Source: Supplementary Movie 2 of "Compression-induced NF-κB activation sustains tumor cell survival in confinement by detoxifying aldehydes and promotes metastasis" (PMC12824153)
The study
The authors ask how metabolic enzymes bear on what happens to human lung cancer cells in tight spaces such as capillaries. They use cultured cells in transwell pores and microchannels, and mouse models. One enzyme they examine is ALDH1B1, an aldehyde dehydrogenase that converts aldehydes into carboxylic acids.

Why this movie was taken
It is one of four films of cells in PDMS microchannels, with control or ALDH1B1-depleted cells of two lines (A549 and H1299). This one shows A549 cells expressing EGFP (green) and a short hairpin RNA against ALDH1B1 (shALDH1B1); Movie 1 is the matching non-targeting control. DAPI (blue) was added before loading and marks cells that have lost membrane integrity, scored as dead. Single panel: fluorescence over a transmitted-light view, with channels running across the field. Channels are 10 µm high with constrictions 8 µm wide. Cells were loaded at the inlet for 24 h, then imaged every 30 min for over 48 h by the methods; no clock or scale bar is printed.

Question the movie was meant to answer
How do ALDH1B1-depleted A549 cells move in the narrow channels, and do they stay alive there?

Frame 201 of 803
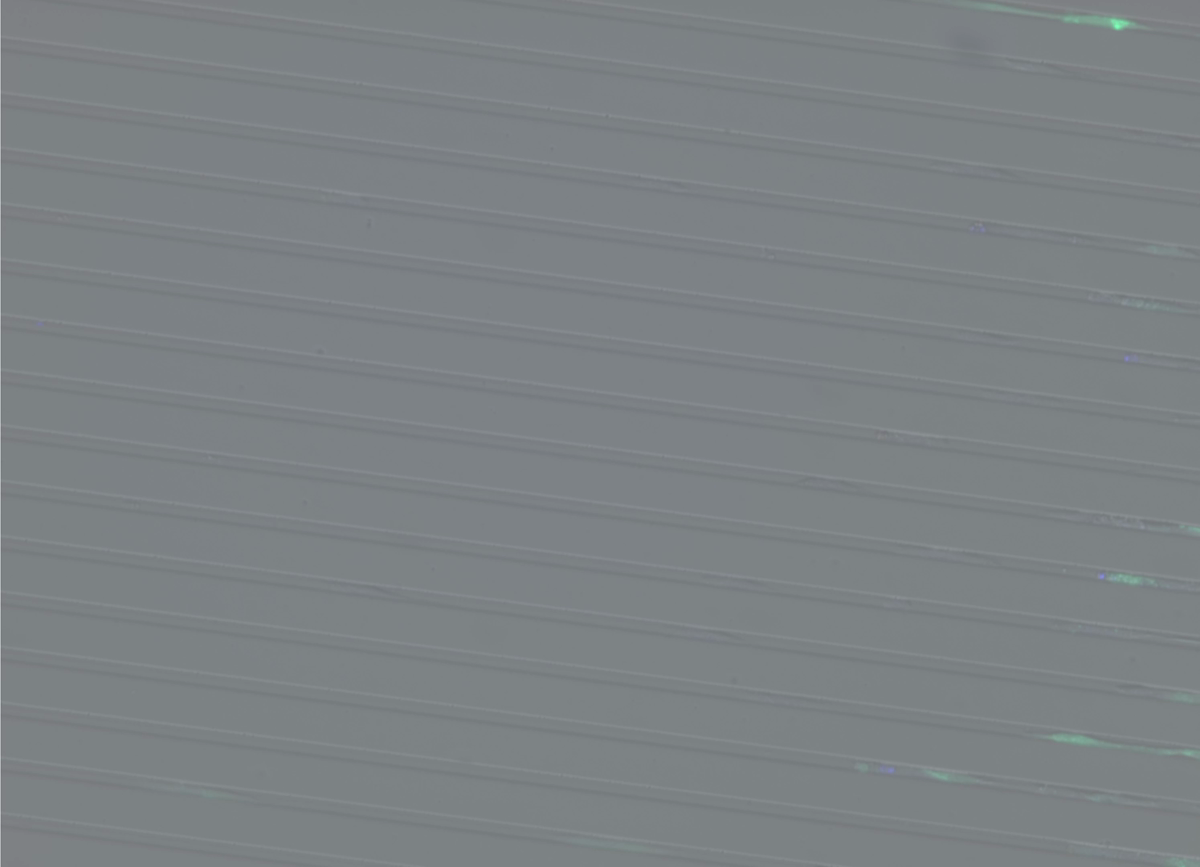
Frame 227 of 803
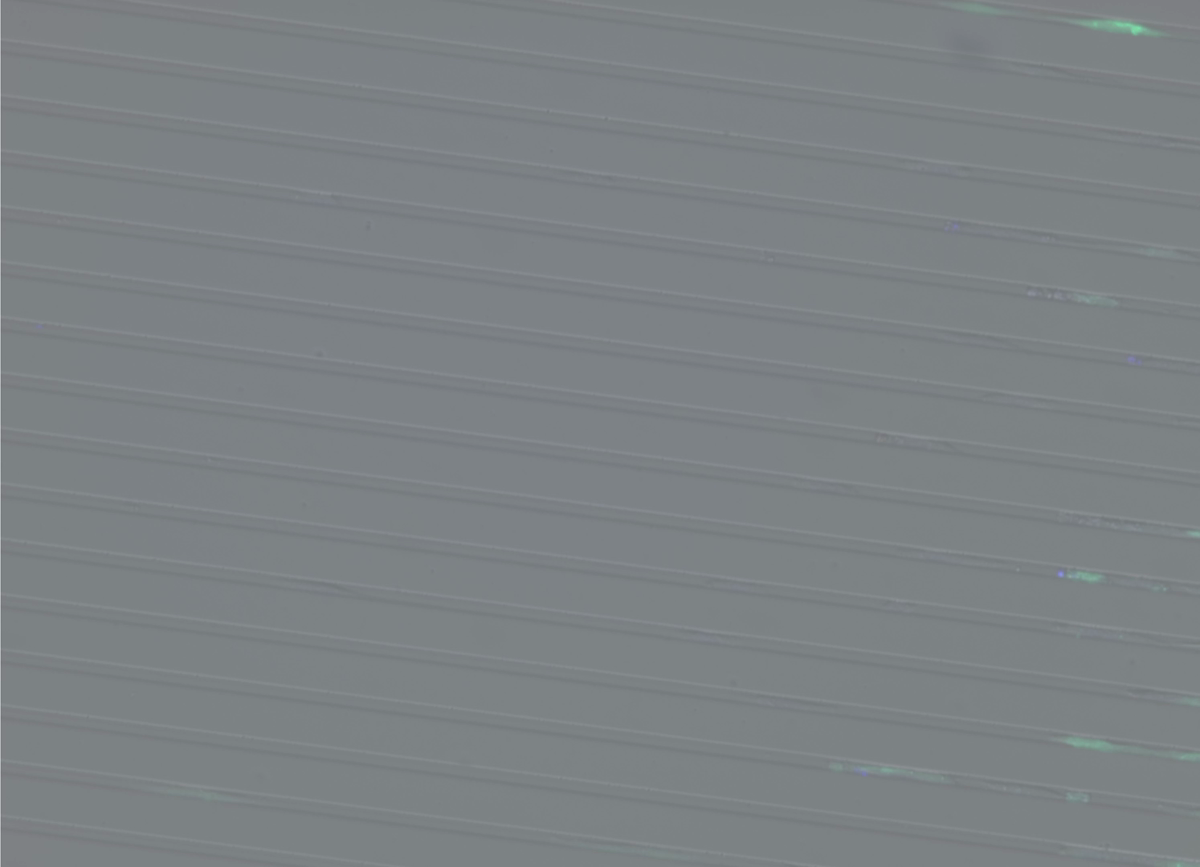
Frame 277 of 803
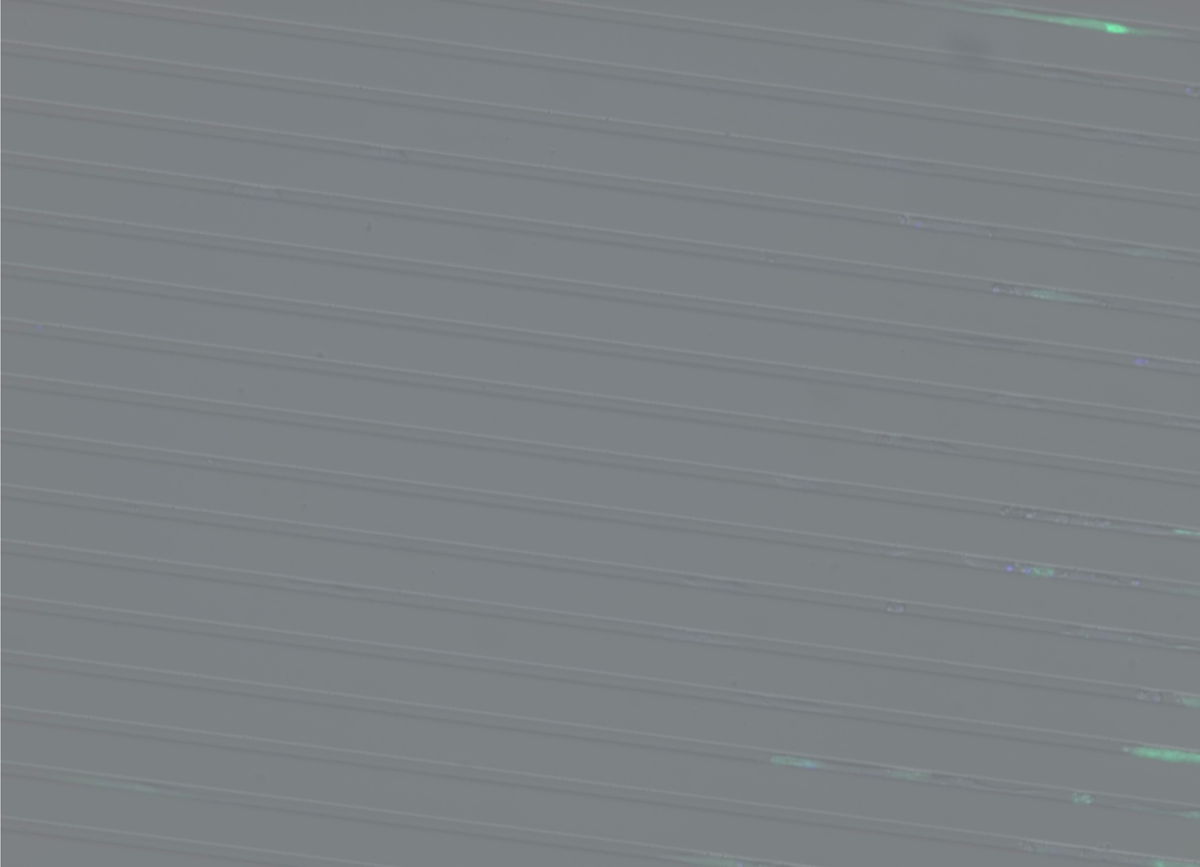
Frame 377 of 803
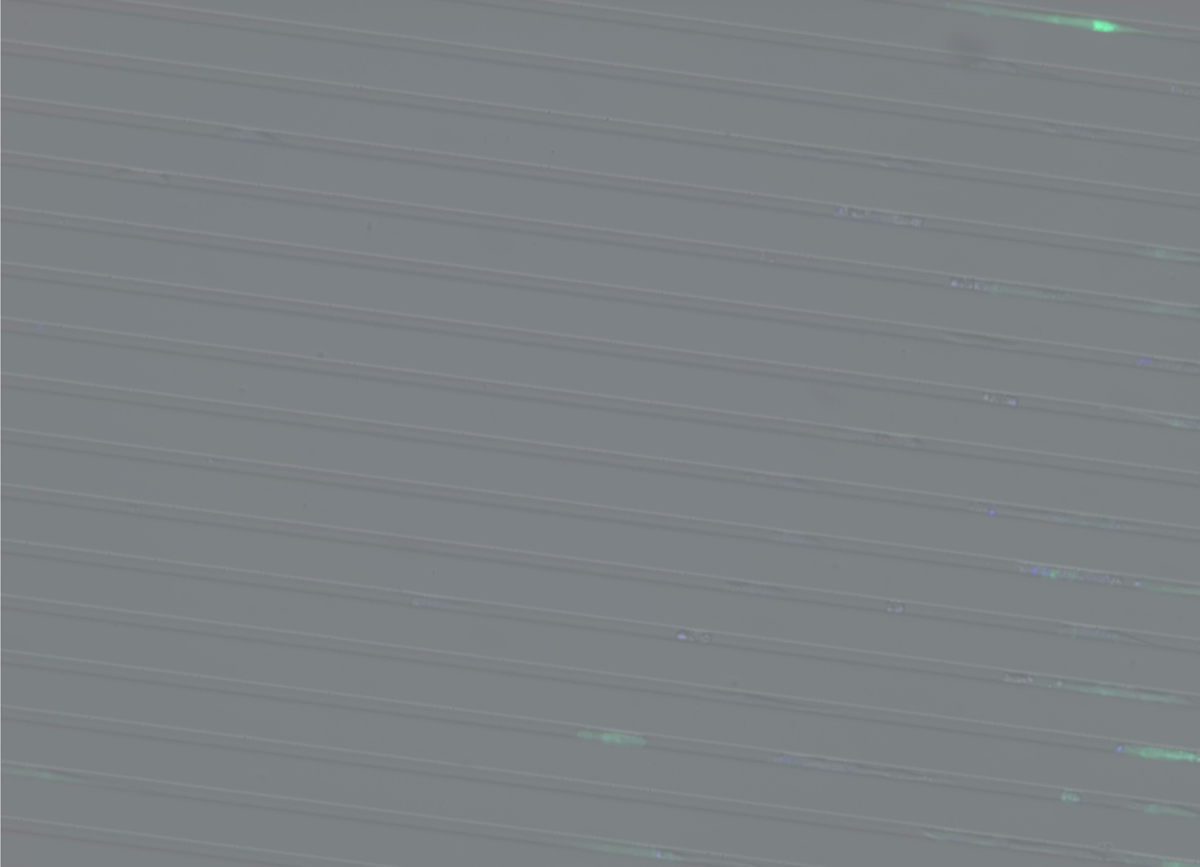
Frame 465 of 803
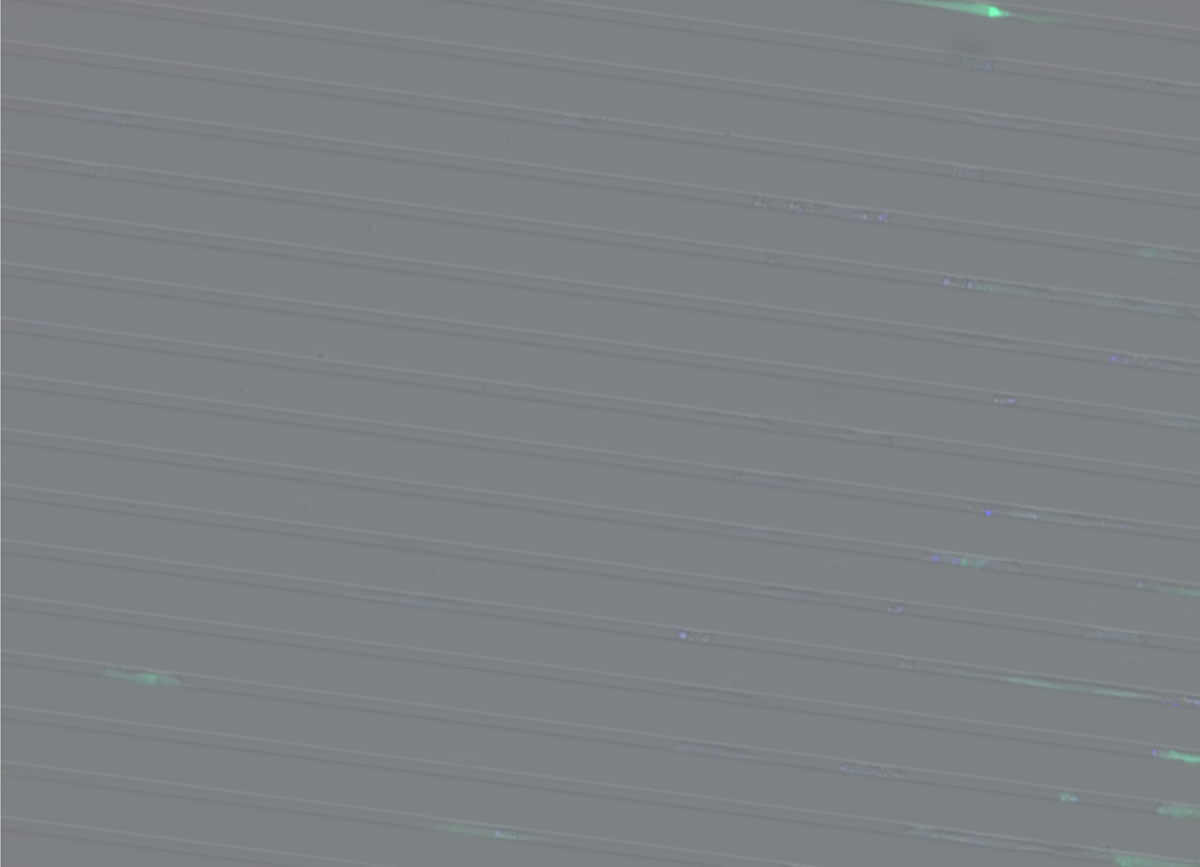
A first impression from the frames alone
DAPI-positive, EGFP-patchy group travels deeper for most of the film with its order kept. The group moves deeper from about frame 201 to the end with DAPI specks ahead and EGFP patches behind, while the EGFP area shrinks and the pieces spread along a translucent body after about frame 377. Corpses cannot crawl and most others stay put, so a live cell must move it. An EGFP-poor neighbour may have taken up the patchy cell, which would make both signals cargo. Alternatives are pushing from behind, or the patchy cell surviving loss of part of itself. Crawling while carrying a dead cell in such a tight channel would be unusual, and it would break a simple DAPI-means-dead score.

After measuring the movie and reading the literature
Dead cell's remains travel with a living cell
In one narrow channel the DNA-stained, green remains of a lung cancer cell move forward, and three times back, with a faint cell body that in the flat image reaches in front of and behind them, so the dye probably marks cargo and not the crawling cell.

The first reader saw DAPI specks and patchy EGFP going deeper with their order kept. For this one group that is real. The leading DAPI spot moves from x=1102 at frame 201 to x=771 at frame 789, while a static dot in the channel stays at 981-983.

What cannot be tested comes first. The film is flat, with no membrane dye, live nuclear dye or z-stack, so no measurement here can show that the remains are inside a cell.

What is seen is this. Up to frame 265 a bright EGFP body travels with a DAPI speck ahead and an EGFP-poor body touching its rear. In one image step, 265 to 277, EGFP falls from 7832 to 3551 units and a second DAPI spot appears. I infer membrane failure. An unlabelled cell ahead divides at about frames 239-251, and one daughter turns back to meet the group. The group retreats 34 px, then runs deeper, backing up twice more by 14 and 23 px. A translucent outline 80-120 px long surrounds the remains in projection in 13 of 17 images where I tried to trace it, with a thin lip ahead.

A case of plain pushing exists in the same movie: a corpse fixed until frame 501 is driven along by an arriving cell and never steps back more than 1 px. The carried group does step back, so pushing alone fits poorly. Attachment to or enclosure by a live EGFP-poor cell is my best reading, at about 60%; full engulfment about 35%.

Several results count against it. The lip may be the returning daughter, leaving the remains between two cells. The first reversal may be that daughter pressing from the front. The lip was only 2 px at frame 627. DAPI later falls to about a third, but the corpse I compared it with had brightened fivefold earlier and a stuck fragment also faded, so digestion is not shown. None of three strips viewed in the other movies shows a single outline around moving specks; there they lie at or near borders between cells. The reader's premise that other corpses stay put is wrong.

Nothing links this to ALDH1B1. The paper cites the films in one sentence and scores DAPI-positive cells as dead. Uptake of dead cells by non-professional phagocytes and cancer cells is known, loaded macrophages keep moving, and confined microglia-like cells migrate after eating beads. What remains is a single new case, and a caution that a moving DAPI-positive object may include a live cell.

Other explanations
1. Remains between a leading and a trailing live cell moving as a train (about 30%). FOR: a daughter demonstrably arrives from the front; specks at or near cell borders in Movies 1 and 4. AGAINST: after about frame 339 only a thin lip lies ahead and no second body is seen to separate to the end.

2. Pushing from behind alone (about 6% after frame 277; quite possible before 265). FOR: one clear case in a nearby channel, where a corpse at x=900-902 until frame 501 is driven to 1017 after a translucent cell reaches it. AGAINST: that corpse never steps back more than 1 px and has no lip ahead, whereas this group backs up 14 and 23 px.

3. One EGFP cell surviving loss of part of itself (about 3%). AGAINST: abrupt EGFP halving with a new DAPI spot, and an EGFP-poor body at its rear beforehand.

4. Drift, flow or display artefact (about 1%). AGAINST: static dot and stuck fragment in the same channel.

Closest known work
Nearest opened: PMC12486203, microglia-like BV2 cells under agarose take up 2 um IgG beads more when confined and then migrate more persistently. Same: uptake with crawling under confinement. Differs: beads, phagocyte-like cells, planar confinement.

PMC7612538 (opened): fly macrophages keep basal motility with many corpses aboard. Differs: professional phagocytes in vivo.

PMC6695441 (opened): normal cells including BEAS-2B lung epithelium engulf dead cells; says cell cannibalism is well known in cancers including lung. Differs: no confined migration.

PMC5505699 (opened): mitosis-driven entosis. Differs: there the dividing cell is the inner one.

PMC6510777 (opened by keyword, a check, no match): T cells in packed channels. PMC4931467 (abstract only): cells deform droplets while passing them in channels.

Left as new: a carcinoma cell moving a dead neighbour's remains both ways along a microchannel, seen once, engulfment unproven. Title-and-abstract searches found no such report.

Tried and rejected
Drift: excluded by static marks. Gradual EGFP bleaching: the loss is mainly one step. DAPI fading as proof of digestion: not kept, since the comparison corpse brightened fivefold earlier and another fragment also faded. 'Most others stay put': rejected, many DAPI spots shift by tens of px in all four movies, though automatic tracks include dim texture and identity switches. Automatic body outline: failed in 4 of 17 images. Knockdown against control was not compared; there is one movie per condition.

